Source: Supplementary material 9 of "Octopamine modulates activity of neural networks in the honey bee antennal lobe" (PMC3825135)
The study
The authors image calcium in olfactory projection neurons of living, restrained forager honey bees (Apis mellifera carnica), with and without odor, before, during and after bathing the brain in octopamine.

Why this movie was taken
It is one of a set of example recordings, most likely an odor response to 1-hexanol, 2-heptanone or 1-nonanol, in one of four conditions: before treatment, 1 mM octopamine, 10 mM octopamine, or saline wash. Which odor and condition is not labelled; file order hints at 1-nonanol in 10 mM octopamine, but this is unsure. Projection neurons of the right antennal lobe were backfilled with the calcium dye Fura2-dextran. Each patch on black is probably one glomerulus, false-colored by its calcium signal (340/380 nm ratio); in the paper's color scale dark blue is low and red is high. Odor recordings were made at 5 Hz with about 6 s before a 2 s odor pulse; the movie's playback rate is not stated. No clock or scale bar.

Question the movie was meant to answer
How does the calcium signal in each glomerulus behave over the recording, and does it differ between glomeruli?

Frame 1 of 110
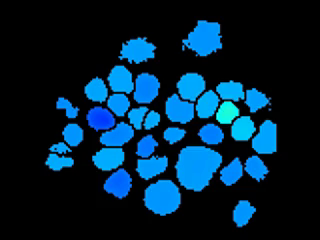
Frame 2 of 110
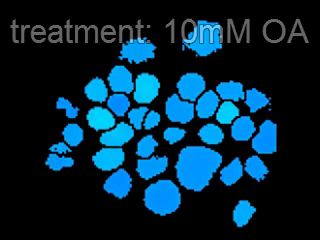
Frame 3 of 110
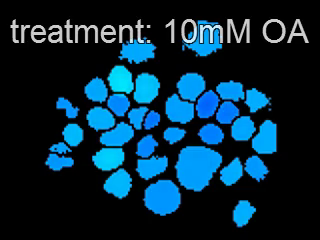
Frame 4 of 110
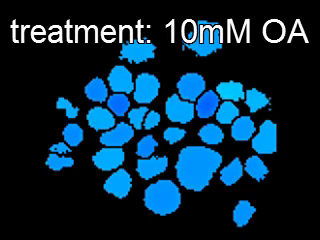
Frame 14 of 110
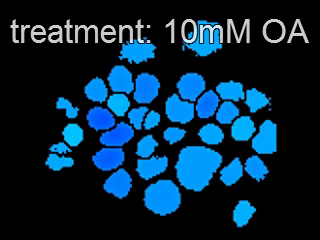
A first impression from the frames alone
A non-responder and its strong-responder neighbor repeatedly take opposite states. The notes mention one swap between these two, but the sheets show it many times. The weak neighbor is high and the trio member low at frames 28, 70, 75 and 109. The reverse holds at frame 30 and at 40-42, late in the odor response. At 109 one is the highest in the lobe and the other joint lowest. Other glomeruli do not switch with them. Reciprocal GABAergic inhibition through local interneurons could do this, and it would be visible both at rest and during odor. The pairing is not absolute: both are high at 13 and both low at 10 and 47, so a shared drive or a switching coupling may add to it. Slight movement across their border, or an unmixing step that pushes neighbors apart, could mimic it.

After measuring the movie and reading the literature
The supposed seesaw pair mostly moves together
Two neighboring odor-processing units in a bee's brain looked as if they took turns being active, but at rest they were clearly alike in 16 frames and clearly opposite in only 6 of 92, so the seesaw comes from a few chosen moments plus an ordinary difference in how each responds to odor.

In a bee's antennal lobe each glomerulus gathers one class of smell input, and local neurons can carry inhibition between glomeruli. The first reader proposed that two touching glomeruli, a weak responder (ROI 9) and a strong, long-lasting one (ROI 13), repeatedly take opposite states, perhaps by mutual inhibition. The decisive test of that cause, blocking inhibition, cannot be run here. I tested the opposition itself, reading the signal back from the colors in the core of each patch.

The quoted frames are real. At 28, 70, 75 and 109 the weak glomerulus is first or second of 33 and the strong one last or next to last; at 30, 41 and 42 this is reversed. As a pattern it fails. Outside the odor response they were clearly opposite in 6 of 92 frames and clearly alike in 16; shifted traces give 10.4 opposite frames on average. All six run one way, and the reverse cases that pass (38, 41, 42) lie in the odor response. Correlation is +0.24 at rest, +0.41 after odor and -0.12 before it, the last indistinguishable from zero. Eleven other neighboring pairs of 36 have as many opposite frames.

In the same lobe the opposition is absent in 0 of 4 comparable movies' favor: resting correlation is +0.62, +0.64 and +0.79 in three odor movies and positive in all four spontaneous segments, including +0.59 in 10 mM octopamine. The measure detects strong opposition (synthetic -0.72; a real nonanol pair -0.54), but weak opposition was not simulated and shared light could hide it.

Some results point the other way. In this movie the pair is the least correlated of the 36 before odor and over the full raw trace. In one 1 mM movie the odor window turns negative (-0.38) once the lobe average is removed. One planned control failed.

What repeats is odor-bound: in all four odor movies the weak glomerulus averages below its baseline in frames 38-45 while the strong one is at or above its own. The dip is small, 0.8 to 1.6 baseline SD, and its cause is untested; one-way inhibition would suffice. The paper already shows prolonged and inhibited responses (Figs. 1d, 3a) and states that background correlation between glomeruli is low.

So the snapshots are seen, repeated opposition is not supported, and mutual inhibition has no positive evidence here. Everything comes from one lobe of one animal.

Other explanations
(1) Reciprocal GABAergic inhibition, about 4%. For: six swap frames, low correlation among neighbors in this movie, GABAergic local neurons in the lobe (Fig. 1). Against: positive zero-lag correlation at rest in 4 of 4 odor movies and 4 of 4 spontaneous segments; no significant negative correlation before or after odor. Lagged values reach -0.22 here and -0.33 in others, untested for significance. The picrotoxin test cannot be run. One-way inhibition onto 9 would be enough for the odor-bound part.
(2) Coupling changed by 10 mM octopamine, about 3%. For: lowest rest r in the one 10 mM odor movie opened. Against: 10 mM spontaneous segment +0.59, the highest of four.
(3) Border movement, about 1%. Against: core and rim agree (+0.24/+0.25), a weak test because patches are smoothly colored; the paper motion-corrected its data.
(4) Unmixing, under 1%. Against: neighbors correlate positively (median +0.48 before odor) and the paper used ICA only to find glomeruli; how the movie was rendered is not stated.

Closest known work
Nearest: PMC3825135 (opened), the same data set: low correlation between glomeruli in background activity, prolonged and inhibited odor responses. It covers what is real here; it does not analyze this pair. Nothing is left as new. 
PMC10299490 (opened, passages): Granger links between bee antennal-lobe glomeruli with and without odor, and notes that inhibitory connectivity is patchy and need not follow proximity; it has no opposite-state pair. 
PMC1770915 (opened, passages): spontaneous projection-neuron activity and odor-induced calcium decreases, abolished by histamine; no pair analysis. 
PMC10317235 (search abstract only): GABA receptors shape response amplitude and time course. 
Galan 2006 was not found and not read.

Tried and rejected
High-pass filtering, lobe-mean removal, lags -5 to +5, rims versus cores, comparison with 36 neighboring pairs and all 528 pairs. Selection test: frames on the sheets gave r +0.14, the other rest frames +0.31, random 35-frame subsets -0.05 to +0.54, so sheet sampling alone is not shown to create the impression; the choice of frames among them matters more (inference). Sensitivity: a synthetic opposed partner gave -0.72 (28 opposite, 1 alike), but that was strong opposition; weak opposition was not simulated. Real opposed neighbors were found in the nonanol movie: ROIs 3/6 -0.54 in odor, 25/32 -0.47 late (the late pair may reflect drift). A planned real control (ROIs 5/21, nonanol) gave -0.01 and failed. Frame 1 and black frame 110 were excluded. A first mask attempt failed. Folders other3 and other13 on disk were not used, being outside the five movies opened.

